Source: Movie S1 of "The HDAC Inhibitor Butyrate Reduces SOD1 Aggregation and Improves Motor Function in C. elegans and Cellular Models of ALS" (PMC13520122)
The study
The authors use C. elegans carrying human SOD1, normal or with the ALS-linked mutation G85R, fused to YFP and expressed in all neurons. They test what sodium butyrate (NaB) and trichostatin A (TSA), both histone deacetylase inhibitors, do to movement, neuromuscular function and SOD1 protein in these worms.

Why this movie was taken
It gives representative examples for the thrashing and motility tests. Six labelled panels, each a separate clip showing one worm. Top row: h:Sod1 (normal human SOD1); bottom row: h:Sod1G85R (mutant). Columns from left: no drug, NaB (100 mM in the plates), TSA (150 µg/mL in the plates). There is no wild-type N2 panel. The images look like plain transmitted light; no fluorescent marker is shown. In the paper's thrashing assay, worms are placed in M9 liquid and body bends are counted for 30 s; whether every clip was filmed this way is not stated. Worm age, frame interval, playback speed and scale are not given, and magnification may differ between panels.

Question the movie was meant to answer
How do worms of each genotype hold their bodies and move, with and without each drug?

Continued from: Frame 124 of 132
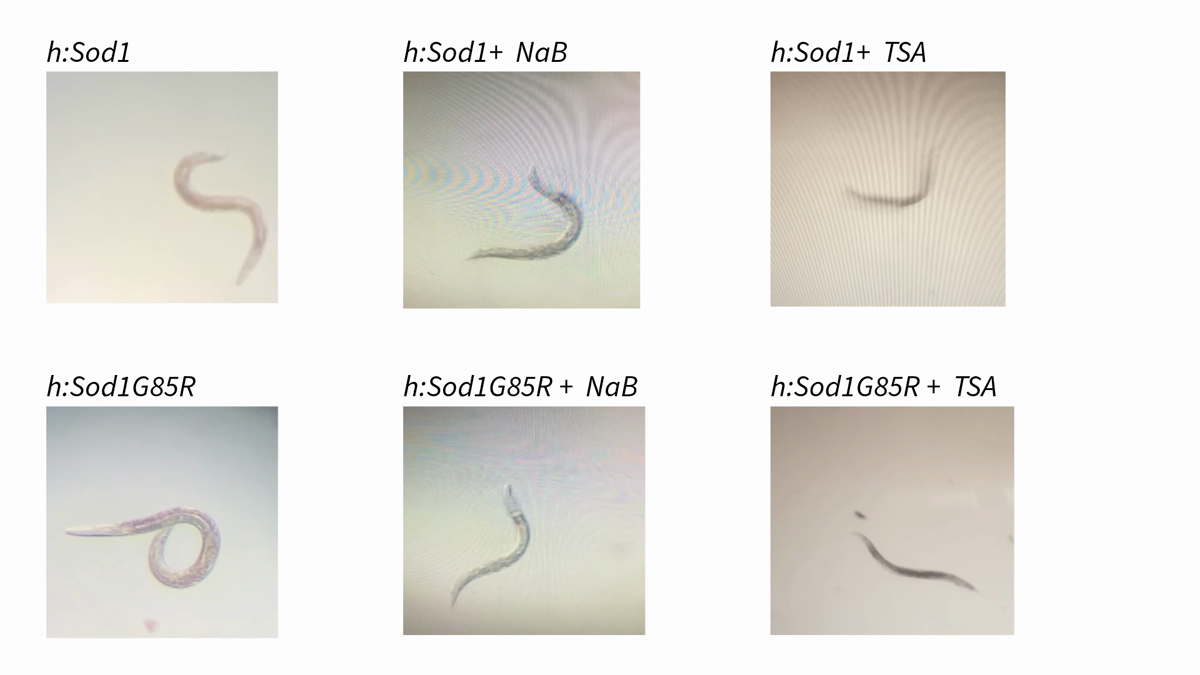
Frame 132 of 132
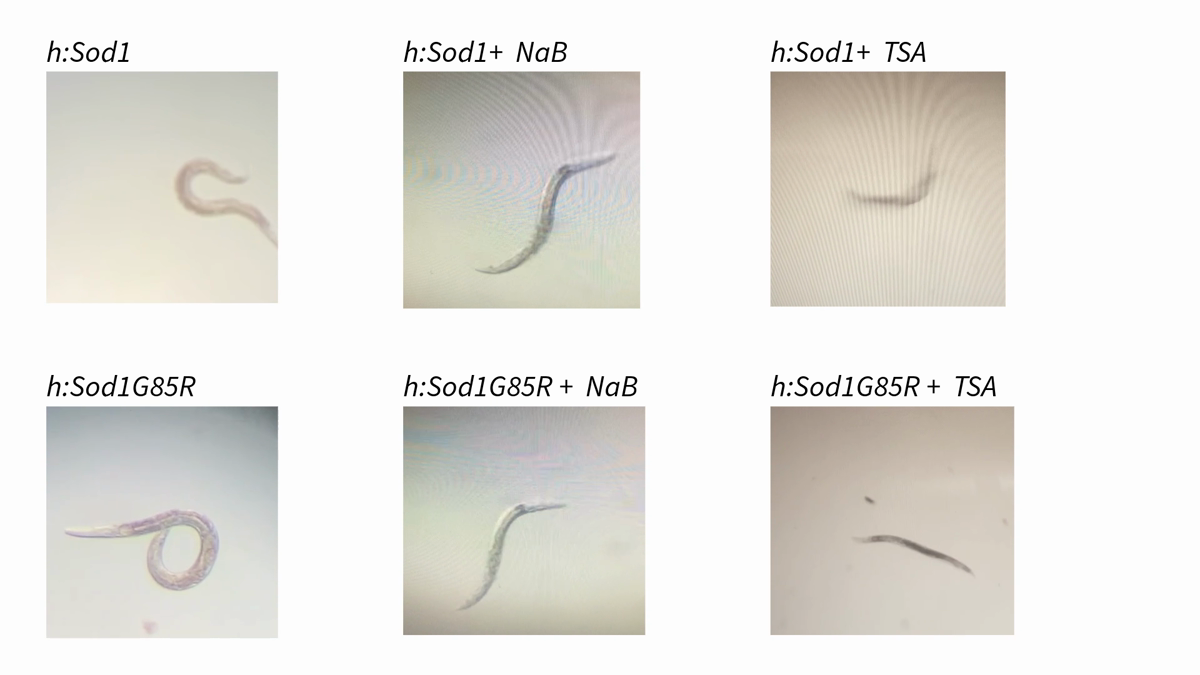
Both NaB worms run another head-led reversal, and their motor circuits pass it rearward. In the G85R worm, the head bends across quickly, then more slowly as the new arch spreads into the neck and the old curve fades toward the tail. The h:Sod1 worm's head crosses a little later, leaving its previous C only near the tail.

The untreated h:Sod1 worm carries its tail bend farther forward into a C while the opposite bend moves out along the neck and head, which reach the edge of the field, so its tail-to-head alternation continues. The G85R worm on TSA next appears in a shallow arch, with its anterior bend reversed; the h:Sod1 worm on TSA gains almost no new pose and is still hooked.

The untreated G85R loop never opens in this clip, although its head moved earlier, so the lasting contraction is confined to the tail half. Deeper alternation on NaB could reflect better balance between excitation and inhibition, but one worm per condition, with SOD1 unmeasured, playback speed unknown and the TSA clips recorded only as separate poses, cannot show a drug effect.

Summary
C. elegans swims by contracting dorsal and ventral body-wall muscle alternately. Cholinergic motor neurons excite one side while GABAergic neurons relax the other, and the bend travels along the body. Here all neurons carry human SOD1-YFP.

Both untreated worms start coiled (frame 1). The h:Sod1 ring holds until its head end lifts free (about 41–46), straightens by 63 and bends oppositely by 80. The tail then unwinds fully by 114, and bends travel from tail to head until 132, the order used in backward locomotion. The G85R worm keeps its tail half looped throughout, but its head swings toward the coiled side (85–107).

Both NaB worms alternate throughout, passing head-led bends rearward about every 33 (h:Sod1) and 38 (G85R) frames. Both sometimes nearly close (13–30, 37–48, 94–110), but each deep bend reopens.

Both TSA worms stay uncoiled. Their images refresh only about every eight frames, so pauses and sudden switches there are not the worms' own. Successive poses show shallow bends passing from one end into the midbody, while the far end hardly changes. Times are frame numbers because the real interval is unknown.

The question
The movie answers partly. Untreated worms of both genotypes hold coils: the h:Sod1 worm recovers late (46–114), whereas the G85R worm stays looped and moves only its head (1–132). On NaB, both genotypes make large, propagated, repeatedly reversing bends (41, 63, 114, 132). On TSA, both stay uncoiled and alternate, with shallower bends that fade toward the far end (30, 63, 97, 124).

Posture in these clips is therefore clear. Thrashing rates, drug benefit and a mutation effect are not: there is one worm per condition, with no N2 panel, uncertain playback, poorly sampled TSA clips and no SOD1 measurement.

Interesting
1. Normal SOD1 also coils, and its half-released shape at frame 63 resembles the lasting G85R loop, with head free and tail wound. In other work SOD1-YFP worms move much better than G85R-YFP worms (PMC2621352), and resting worms in liquid hold sharp bends (PMC7478975), with quiescence scored regardless of head movement (PMC2834598). A resting bout may therefore explain both coils; a mutant-specific failure to release the tail is the alternative. Confidence is low. Film N2, YFP-only and both SOD1 strains for longer, with calcium imaging of opposing muscles and gentle touch to test arousal.

2. TSA bends fade before the far end, while NaB bends reach the tail, although both drugs inhibit histone deacetylases. Dose, toxicity, age or butyrate's other actions could explain this. I am fairly sure of the pattern in these poses, not the cause. The poses recur about every 25–30 frames, but a faster beat could hide between images. Film directly at a high frame rate and compare curvature kymographs at doses matched for histone acetylation, including N2 and vehicle.

3. The G85R worm on NaB lingers in deep bends before release (13–28, 94–108), but the h:Sod1 worm does so too (37–47), so this need not come from the mutation. Delayed inhibition or proprioceptive switching could cause it. Confidence is low. Measure dwell time against curvature in many worms, including GABA-deficient unc-25 mutants, while imaging motor-neuron calcium.

